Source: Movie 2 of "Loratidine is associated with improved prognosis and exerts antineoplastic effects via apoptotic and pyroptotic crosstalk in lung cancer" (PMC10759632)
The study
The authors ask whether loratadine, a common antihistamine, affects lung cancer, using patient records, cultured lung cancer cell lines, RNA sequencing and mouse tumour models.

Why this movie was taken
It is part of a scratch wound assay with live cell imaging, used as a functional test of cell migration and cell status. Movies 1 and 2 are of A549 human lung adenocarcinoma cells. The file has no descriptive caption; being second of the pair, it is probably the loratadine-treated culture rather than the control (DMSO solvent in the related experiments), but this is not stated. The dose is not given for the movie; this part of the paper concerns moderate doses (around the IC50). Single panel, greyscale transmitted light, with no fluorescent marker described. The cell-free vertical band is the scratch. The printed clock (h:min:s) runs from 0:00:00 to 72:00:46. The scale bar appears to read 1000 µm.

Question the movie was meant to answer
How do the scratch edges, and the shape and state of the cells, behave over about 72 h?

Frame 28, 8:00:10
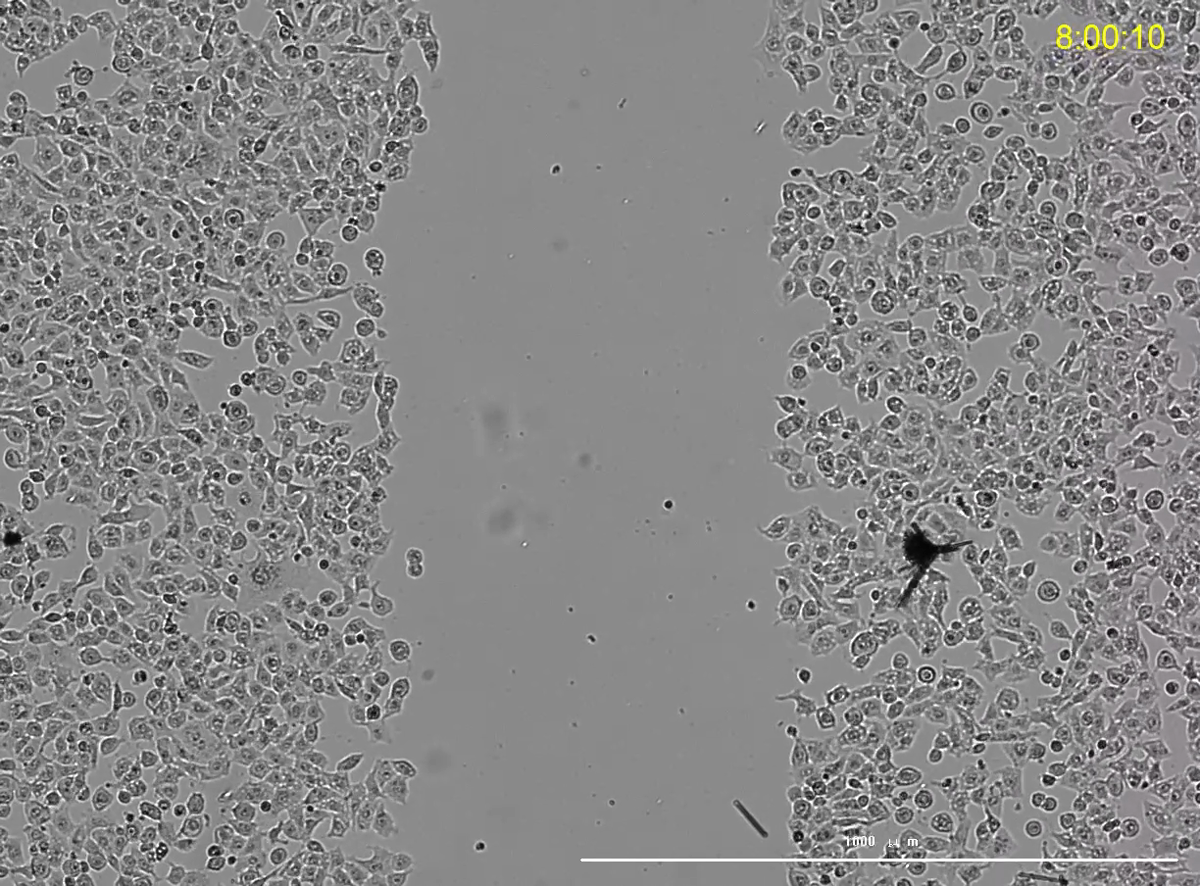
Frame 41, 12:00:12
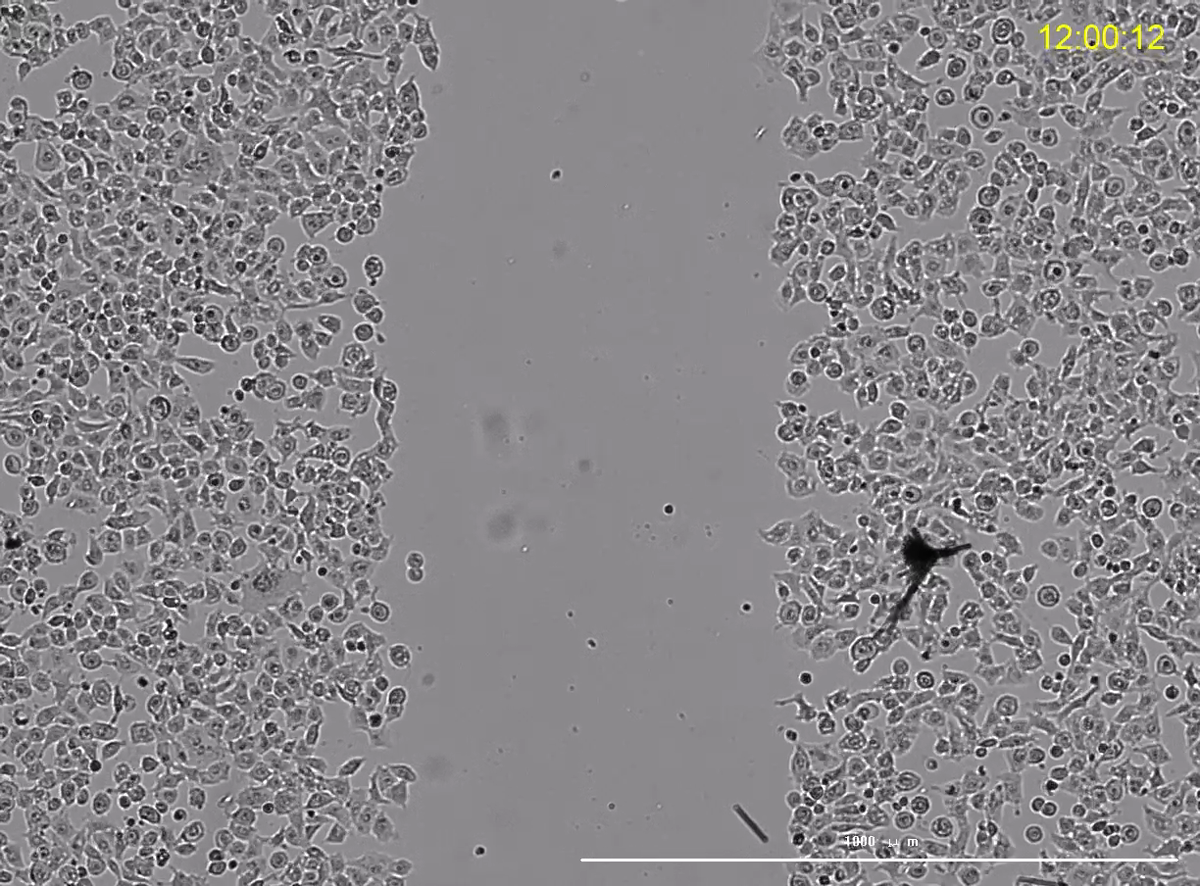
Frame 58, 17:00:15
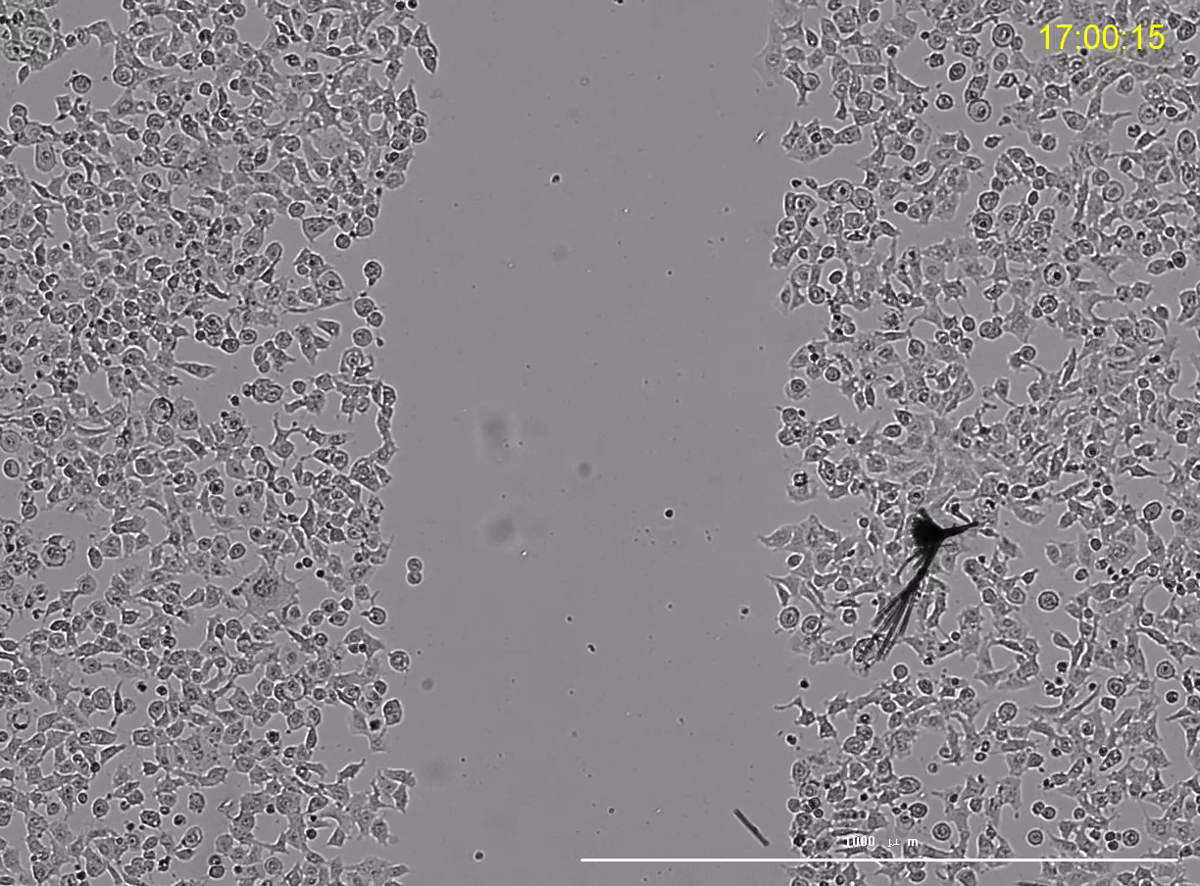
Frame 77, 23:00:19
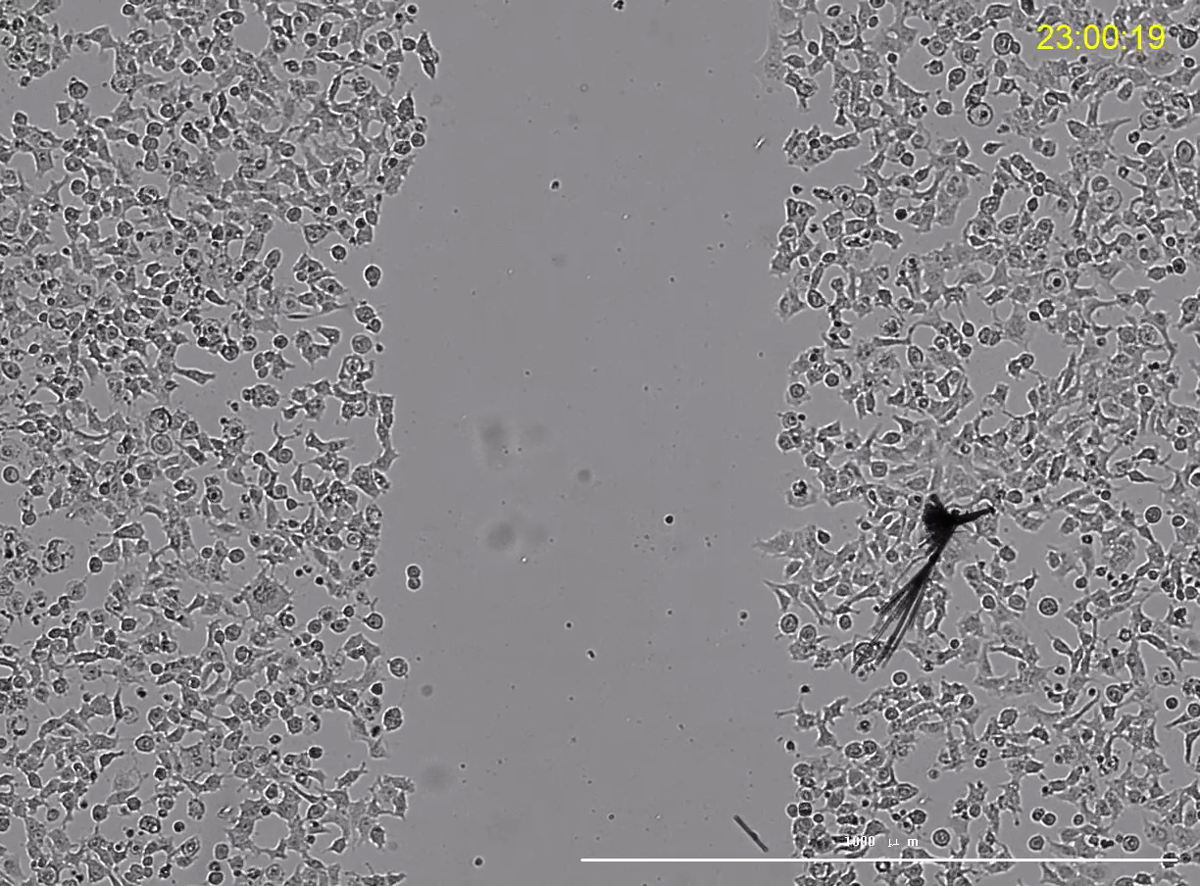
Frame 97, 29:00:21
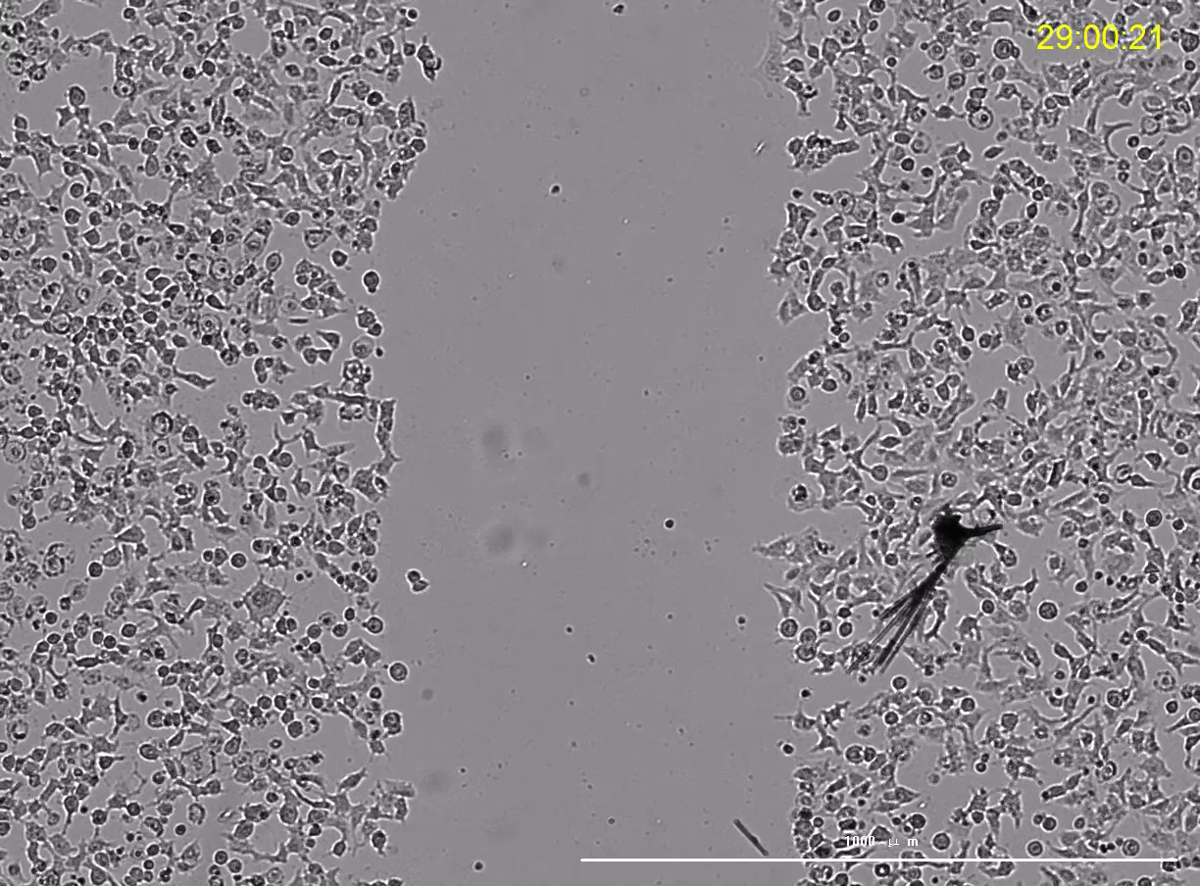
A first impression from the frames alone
A class of smooth round cells with a visible central nucleus forms within hours, then stays almost unchanged for days. Several cells become large, smooth-edged and round with a clear concentric nucleus by about 4-12 h. Some then keep their shape and place through much or all of the remaining movie, while neighbours contract, round up or fragment. This is too long for normal mitosis and unlike apoptotic fragmentation. Lytic forms of death (pyroptosis, necrosis) are known to leave swollen, flat, adherent ghosts with a visible nucleus, so these could be early lytic deaths rather than arrested living cells. The population would then contain two death routes: early swelling without fragmentation, and later shrinkage with fragmentation. The route is a guess, because no viability signal is present.

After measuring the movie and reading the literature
Long-lasting round cells in a drug-treated lung cancer culture
In one drug-treated lung cancer culture, 5 of 16 round cells picked at 12 hours were still found in place 52 hours later, but the best-tracked ones had shrunk by then and nothing measured shows that they are early burst "ghosts" or a separate kind of death.

Viability was not measured, so death and its route are untested; all A549 counts come from one treated well.

What is there. The movie is hourly images repeated to 243 frames. After removing about 25 px of drift, the named large cell can be followed as one object: spread and angular at 0-1 h, nearly round by 2-4 h, in place to 72 h. 'Almost unchanged' is wrong: its area rises 27% from 2 to 12 h, falls 30% by 24 h while it darkens, and is then steady. The left cell of the pair rounds at about 16 h; the touching pair forms at about 26-28 h.

Is it a class? Of 16 matched cells at 12 h, 13 are re-found after 8 h and 5 after 52 h (chance 2-4%). In the A549 control 0 of 5 are re-found after 4 h, 1 of 5 after 8 h and 0 of 5 after 16 h. Treated PC9 gives 13 of 37 and 3 of 37, so long persistence does not clearly repeat. By eye only 1 of 12 clearly stays smooth to 72 h.

Are they early ghosts? Not shown. Against: shrinkage from 12 to 24 h in 5 of 6 cells, with stronger edge contrast; hourly stillness close to the sheet's (0.88 vs 0.84 at 2-6 h, equal from 20 h; control 0.72-0.77); interior change peaking at 8-16 h in 2 of 5 cells. For: the two cleanly outlined cells both enlarge first, and round cells are stiller than the sheet over three of six long gaps, about equal in three. I favour one continuum of poisoning, with rounding at different times, sometimes enlargement, then condensation (inference, about 55%). Lytic ghosts (20%) and arrested living cells (17%) stay open.

Source and literature. Fig 2F shows this field as moderate-dose loratadine. The paper shows balloon-like cells at the high dose; at the moderate dose double-positive cells and GSDMD-N do not rise, GSDME-N does. Its 85% double-negative flow result at 48 h warns against equating stillness with death. Swelling versus shrinking death in label-free time-lapse is established; antihistamines of this kind are known to kill lung cancer cells. What is new is only timing in a few cells at this dose. A dye-exclusion time course would settle it.

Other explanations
1. Early lytic death by 4-12 h leaving ghosts (first reader). For: enlargement to 12 h in 2 of 2 clean cells; visible nucleus; greater long-gap stillness in three of six comparisons; GSDME-N already up at moderate dose (Fig 3J). Against: interiors of A and the left cell change most at 8-16 h (only 2 of 5 cells; passive shape change or focus could do this); later 15-31% contraction in 5 of 6 with stronger edge contrast, unexpected for an emptied cell (inference); moderate dose gives no significant rise in Annexin V/PI double-positives and flat GSDMD-N and IL-18 in A549 (Fig 3F, I, L). Needed test, dye exclusion, cannot be run. About 20%.
2. Living but arrested round cells, dying later. For: round form, changing interior until about 16 h, G2/M effects of loratadine cited by the source, 85% double-negative at moderate dose. Against: no metaphase plate or division seen; A's interior reaches 0.98 by 48-60 h. About 17%.
3. Lysosomal, caspase-independent death (PMC4972561): a possible mechanism for any of the above; no lysosomal signal, so untested.
4. Focus, drift, repeated frames: corrected or controlled except for focus in the first hours. About 5%.
5. Effect of the crystal: similar cells lie across the wound, e.g. (377,601), (362,322), (398,645). About 3%.

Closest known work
Nearest: PMC10759632 (source, opened): balloon-like cells and apoptosis-pyroptosis crosstalk in loratadine-treated A549; differs in dose (high) and has no single-cell time course. PMC6994697 (opened, passages): label-free time-lapse separates lytic death (swelling, rupture) from apoptosis (area decrease, gradual rounding, blebbing), with caspase and PI signals; other cells and drugs; our cells enlarge, then shrink, and fit neither cleanly. PMC4972561 (opened, passages): cationic amphiphilic antihistamines cause lysosomal, caspase-independent death in lung cancer cells; no such morphology in the passages read. PMC11819771 (opened, passages): loratadine 30-60 uM is cytotoxic to A549; autophagy-mediated apoptosis in H23/PC9. Listings only, not opened: PMC8751435 (apoptosis and GSDME pyroptosis in A549), PMC4109319 and PMC10419281 (oncosis with swelling). Left as new: only the timing of rounding, enlargement and shrinkage of a few cells at moderate dose in one well.

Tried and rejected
Whether round cells are uniquely frozen: not settled; hourly scores are close to the sheet, but three of six long-gap scores are higher in round cells. Random patches were chosen by texture on one side and may include round cells. Rotation-corrected interior correlation added nothing. Texture coverage was insensitive and spoiled by control focus (0.58 at 2 h in control). High-frequency focus index changed little in the main movie, so focus can be neither excluded nor quantified. Outlines of the touching pair failed at many hours (CV 0.2-0.5); c3, c5 and c7 are also poor at several hours and are used for direction only. Interior scores for c3, c5 and c7 were cut off in the output and are not used. Cell sets differ between tests: 12 larger cells, 16 cells, 12 away from the edges. Numbers for different start times overlap in cells. No bright-field test here can show membrane rupture.

